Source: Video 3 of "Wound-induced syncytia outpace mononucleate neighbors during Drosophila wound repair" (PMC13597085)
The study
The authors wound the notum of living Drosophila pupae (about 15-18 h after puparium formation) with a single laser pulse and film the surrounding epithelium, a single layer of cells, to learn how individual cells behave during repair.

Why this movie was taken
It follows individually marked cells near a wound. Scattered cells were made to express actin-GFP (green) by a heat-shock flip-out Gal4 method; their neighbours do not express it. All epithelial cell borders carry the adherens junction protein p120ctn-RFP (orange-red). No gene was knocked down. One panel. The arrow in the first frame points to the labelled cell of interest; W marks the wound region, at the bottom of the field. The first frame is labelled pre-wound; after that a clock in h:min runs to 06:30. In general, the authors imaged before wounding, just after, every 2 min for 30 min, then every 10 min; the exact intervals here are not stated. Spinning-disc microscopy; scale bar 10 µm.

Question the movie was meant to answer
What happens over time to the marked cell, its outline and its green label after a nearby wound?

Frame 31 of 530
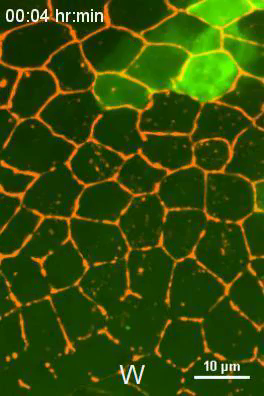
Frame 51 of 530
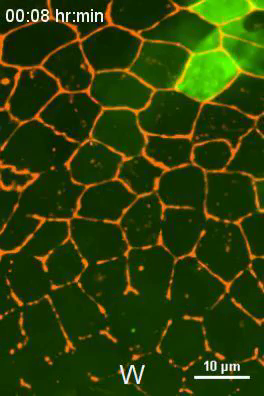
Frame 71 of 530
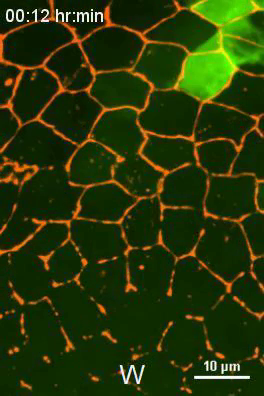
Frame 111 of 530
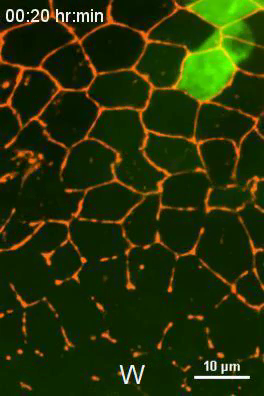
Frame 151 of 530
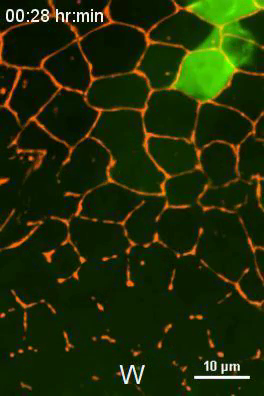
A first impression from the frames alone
A touching neighbour is refused by the syncytium while several wound-side cells join. Seen: the marked cell shares label with cells toward the wound, but the bright cell directly against it keeps a sharp intensity step and is still a separate labelled cell at 6:30. It also touches a flanking cell that seemed to receive label. Inference: contact with a fusing cell is not enough. Local membrane damage, a fusion-competent state, or a block linked to cell fate could decide who joins. Fusion seems directed toward the wound, although this is one example.

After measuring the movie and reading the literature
Bright neighbour stays separate while marked cell fuses
Beside a wound in fly skin, one cell merged with a neighbour within minutes while a brightly labelled cell touching it stayed separate to the end of the film, a fate the source paper already reports for about half or more of the cells near a wound.

What cannot be answered comes first: nothing in these movies reports membrane damage, fusion competence or cell fate, and no photoactivation was done. The cause of the difference between the two cells is untested.

What is seen concerns one pair of cells. The marked cell (A) shares actin-GFP within minutes: 194 at 0:00, 102 at 0:04, 43 at 0:28, as its recipient rises from 83 to 109 by 0:04. The touching bright cell (B) is 203 at 0:04 and 195 at 0:28, with a sharp step at the border. B keeps an apical area of 64-77 µm² to about 2:40 while A shrinks from 73.5 to 24.6 µm². B is separate at the end. The observation is confirmed.

Against a simple refusal, B's apical signal falls from 194 to 108 after 0:40. B is also spreading: summed over its labelled area the loss is 26%, much of it in one step when the imaging intervals lengthen. I infer that shape or focus explains most of it, but a small exchange is not excluded. The flanking recipient is uncertain early (37 against 38 for an outer cell) and clearer by 1:30 (52 against 35).

The statement that touching a fusing cell is not enough holds here, for one cell. It is also ordinary. In the paper, 67% of labelled cells within 80 µm persisted and 47% within 70 µm fused; this border is about 56 µm from the W label. The suggested direction is published too, as 196 tangential against 39 radial breakdowns. A|B is radial and fits, but B's wound-side border is tangential, at 69-80 degrees, and stayed closed. One border fits and one does not.

Video 6 repeats the pattern to 0:30 only: the source and recipient equalise (127 and 138 at 0:04) while a bright touching cell, cut by the image edge, stays high, from 242 before wounding to 188 at the end with a low of 152. Video 2 gives no clean test and shows that brightness differences can exist within a fusing chain.

The nearest paper is the source itself. Larval work described unfused peripheral cells in 2004. Figure 2C could not be opened. What remains new is a single example, so I score it low.

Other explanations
1. Slow or aborted exchange without equalisation. For: B's summed label falls 26% while A and R1 rise; the paper saw 3 cells mix without fusing. Against: background D rises by 14 when A rises by 15 and R1 by 17, so little rise is specific to the pool; much of the drop comes as one step at frames 171-191, where imaging intervals lengthen, so focus or exposure may contribute. About 13%.
2. B is fusing late by apical shrinking. For: area falls after 3:00. Against: its label concentrates rather than dilutes. About 4% within the film; cannot tell afterwards.
3. Display, overlap or drift artefact. Against: the step follows the p120 border in every usable profile and B is mostly below clipping. Under 2%.
Causes that are separate from these outcomes and untested: local membrane damage, fusion competence, sensory organ precursor fate. The film gives no evidence for or against any of them.

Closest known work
PMC13597085 (source, opened): nearest. Same tissue, label and outcome: many labelled cells persist unfused near fusing cells, with a fivefold tangential bias. Left as new: only that this particular touching pair differs, which is an example, not a finding.
PMC479041 (opened, passages): larval puncture wounds; some peripheral cells orient to the syncytium but have not fused. Fixed tissue, no label exchange.
PMC7860123 (opened, passages): adult epidermis; integrin and Fak needed for fusion. No choice between neighbours.
PMC10943363 (opened, passages): extra nuclear DNA near notum wounds; mentions fusion, not who fuses.
Searches returned no paper on sensory organ precursors refusing wound fusion; absence there is not proof.

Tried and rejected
Reading B's dimming as fusion: no equalisation, and summing label over the spreading cell cuts the loss to 26%, which stays unexplained. Border orientation as the full explanation: B|F is tangential yet closed. Saturation: B is mostly below clipping except frames 11-21. Watershed areas at frames 1, 171 and 331 failed and were not used. B|F angles use endpoints read by hand. The B window sum has hand-set limits and may include some overlap from neighbours. Video 2 as a replicate: the leftmost cell of its chain is brighter than the rest yet later shrinks, so a brightness difference alone does not prove separation. Fate and damage: no marker, cannot be tested.

